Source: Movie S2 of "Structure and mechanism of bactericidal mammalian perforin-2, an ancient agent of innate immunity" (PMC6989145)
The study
Perforin-2 (PFN2) is a pore-forming protein of macrophages and other phagocytes. The authors study how it assembles and acts on membranes, using cryo-EM, crystallography, functional assays and high-speed atomic force microscopy (HS-AFM).

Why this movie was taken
It belongs to the HS-AFM description of PFN2 assemblies; a companion movie shows the protein on bare mica. No cells are present. Purified mouse PFN2 was incubated for 5 min on a supported bilayer of E. coli lipids on mica, rinsed, and imaged in buffer at pH 7.5, with no acid added. Single panel. There is no fluorescent marker: a tip scans the surface line by line, and the brown-to-white colour is presumably height (brighter is higher), although no colour scale is given. The printed clock runs from 10 s to 50 s over 5 frames, about 10 s apart if evenly spaced. No scale bar is visible; the field size is not stated. The green strip at the right edge is not explained.

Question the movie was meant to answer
What shapes do PFN2 assemblies take on a lipid bilayer, how are they arranged relative to one another, and do they change over time?

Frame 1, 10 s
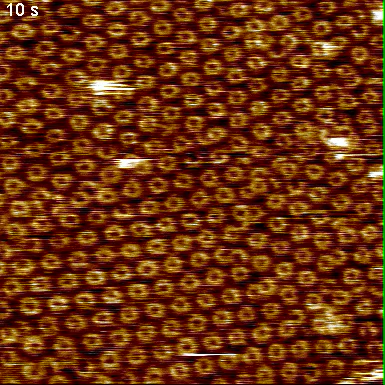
Perforin-2 sits on this bacterial-lipid bilayer as a crowded layer of ring-shaped oligomers, most likely pre-pores of its killing machinery rather than open pores. In phagocytes, perforin-2 is thought to help kill engulfed microbes. Each subunit carries a MACPF domain, whose helices can unfurl into membrane-spanning β-hairpins, and a P2 domain that binds lipid. Structural work shows 16 subunits closing into a ring, with the pore-forming domain in the pre-pore facing away from the membrane that P2 holds (PMC9713709); acidification, as in a maturing phagosome, triggers insertion. At pH 7.5 that trigger is absent, so the movie probes how the assemblies are shaped and packed, and whether they move or change.

Most assemblies already appear as closed rings of similar size with a low centre, so assembly was largely complete before imaging. The low centre is the ring's lumen and does not show that the bilayer is perforated. The rings pack with near-hexagonal neighbours in ordered domains: one fills much of the lower field, another much of the upper field, with its rows turned by roughly 25°. Order breaks down where the domains meet and in patches toward the right edge, and there some outlines touch or look incomplete. Some of those gaps may be line-scan noise rather than true arcs. The few tall, streaked patches are probably loosely held protein or lipid dragged by the tip. One frame cannot show whether the rings diffuse.

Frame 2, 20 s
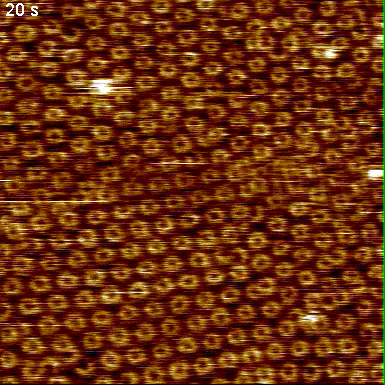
The perforin-2 rings largely hold their places over these 10 s, answering the question left open by the first frame. Across both ordered domains, nearly every ring can be matched to itself within a small fraction of the spacing between rings, with the same neighbours. The assemblies are therefore not diffusing freely on this timescale. Crowding is the likeliest cage: in other work on E. coli lipids, sparse pre-pores moved too much to resolve, and became less mobile when packed into a hexagonal lattice (PMC6753088). Ring-to-ring contacts may add to it, and rattling between scans would go unseen.

The less regular patches at the domain border and toward the right edge are harder to follow. Some outlines there look more complete and others less, which fits scan noise better than subunits joining or leaving. The faded band across the middle is probably poorer tip tracking, since rows on either side are unchanged. Some tall patches have gone or changed shape while others remain, as expected for loosely held material. No ring clearly switches to a different form, consistent with pre-pores without an acid trigger.

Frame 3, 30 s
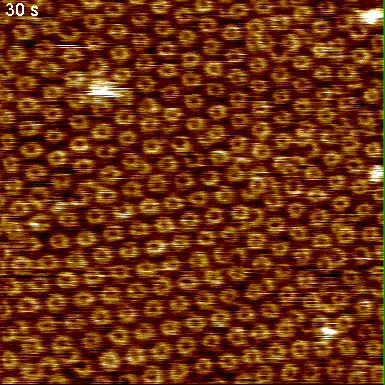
The perforin-2 layer stays locked in place for another 10 s. Rings in the ordered rows keep the same positions and neighbours, which extends the caging to about 20 s of watching. Rings are now distinct through the middle band that had faded, so the assemblies there had not dissolved or flattened; the tip had simply tracked them poorly.

One earlier reading needs softening: some incomplete outlines are probably real. Right of centre, a closed ring has a partial outline pressed against its side in both scans, and a touching pair lower down also recurs, whereas random line noise should not repeat. These could be arcs that ran short of subunits or met a neighbour before closing, or whole rings crowded and partly masked. None visibly closes or grows.

The tall material is less settled: some patches stay, one has disappeared and others appear at new spots, consistent with weakly held protein or lipid. No ring shows a clear pre-pore-to-pore change.

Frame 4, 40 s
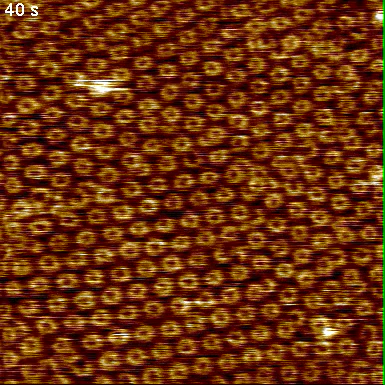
The perforin-2 layer stays arrested: the rings keep their positions and neighbours for a further 10 s, so the packing has now held for about 30 s. A lipid diffusing at the 2–3 µm²/s measured in one supported bilayer (PMC4704007) would wander micrometres in 10 s, so these oligomers are strongly restrained, probably by crowding and contacts between rings. A few rings toward the lower left that were blurred now show clearer rims and lumens at the same sites, while about as many others blur; this fits changing tip tracking rather than new assembly.

Some touching pairs recur, supporting real close contacts or partial assemblies. The partial outline beside the closed ring right of centre is less distinct, too ambiguous to call subunit loss. Loosely held tall material still changes while the rings beneath and around it stay put. No ring visibly converts, as expected for pre-pores without acid.

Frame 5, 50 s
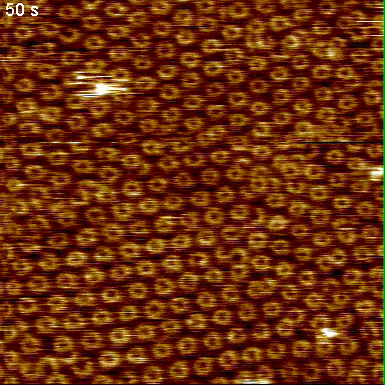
The perforin-2 layer ends the movie as it began, with its rings held in place among the same neighbours for about 40 s. The small offsets between scans are shared locally: much of the lower half shifts together by only about a twentieth of the ring spacing, while rings at the far upper left shift the opposite way. That looks like scan distortion, or at most slight creep, rather than diffusion of single rings or exchange of places. A few lower-left rings crossed by thin bright streaks in the last scan now show their rims and lumens. Those streaks spanned only a few scan lines, so a brief encounter of the tip with loose material is likelier than a coat that later detached.

Not all the tall material is equally loose: the patches at upper left, right edge and lower right return at the same spots, so they are probably anchored. The partial outline right of centre, faint in the last scan, can again be made out, and some touching pairs nearby persist without closing or separating. They look like stalled arcs or stable contacts, gathered where ordered domains meet.

No ring visibly changes form or grows taller. This fits pre-pores waiting for acid: in the acid-shock work, rings rise by about 4 nm and most break into arcs (PMC9418332), and nothing like that appears here.

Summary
Perforin-2 is thought to help phagocytes kill engulfed microbes. Structural work shows 16 subunits closing into a pre-pore ring, held on the membrane by P2 domains with the pore-forming MACPF domains facing away. Acid triggers those domains to unfurl and insert. Here the oligomers sat on E. coli lipids at pH 7.5, without that trigger.

At 10 s the protein already formed a crowded layer of mostly closed rings, so assembly largely preceded imaging. From 10 to 50 s the rings kept their positions and neighbours, moving no more than a small fraction of their spacing. Crowding probably restrains them: sparse pre-pores on E. coli lipids are mobile elsewhere (PMC6753088), and in a companion movie of this paper rings swept away by the tip return once its force is relaxed. Rings that faded across the middle at 20 s were distinct again at 30 s, so poor tip tracking explains the loss. Some touching pairs recurred without visibly closing or separating. Tall material, probably loose protein or lipid, came and went in places. No ring visibly changed form, as expected for pre-pores without acid.

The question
The movie answers the question largely. Shape is clear in all five frames: most assemblies are closed, similarly sized rings with a low lumen, alongside a few touching or apparently incomplete outlines. Arrangement is also clear: they form a single crowded layer with near-hexagonal neighbours, divided into ordered domains whose rows are turned by roughly 25° from each other. Order fails along the domain border and in patches toward the right edge, where many of the touching and incomplete outlines lie. Comparing 10 s with 50 s shows no exchange of neighbours or visible conversion.

Events faster than about 10 s, or slower than the 40 s span, remain unseen. Subunit number cannot be counted here. Without a height scale the pre-pore state is not proved, but it is well supported: acid-made pores stand about 4 nm taller and are mostly arcs (PMC9418332), and no such rise or break-up appears.

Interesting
1. Paired outlines, including one right of centre and one lower down, recur across the scans with centres only about half the usual spacing apart, and several lie on the border between ordered domains. At least one partner is probably an arc, because two complete pre-pores with wide bases may not fit; the companion movie on mica shows interlocked arcs. I am fairly sure they are real, less sure of their form. Faster, smaller scans and negative-stain EM of the same preparation could decide.

2. Rings in the ordered rows stay put although most show low gaps between their rims. Their centres lie a little over twice the rim diameter apart, so wider parts hidden below the rim, probably including the P2 domains, may already touch; long-range repulsion is another possibility. Firm attachment to the mica is less likely, since swept rings return. The immobility is clear; its cause is a guess. Sparser coverage, varied salt and a cushioned bilayer would separate these causes.

3. Some tall material is persistent: the upper-left and right-edge patches are present in every frame, while the lower-right one sits at one spot only from 30 s and appeared nearby before. They could be aggregates, stacked rings or membrane defects. I am moderately sure some are anchored, but not what they are. Height profiles, varied tip force and a protein-free bilayer would test this.

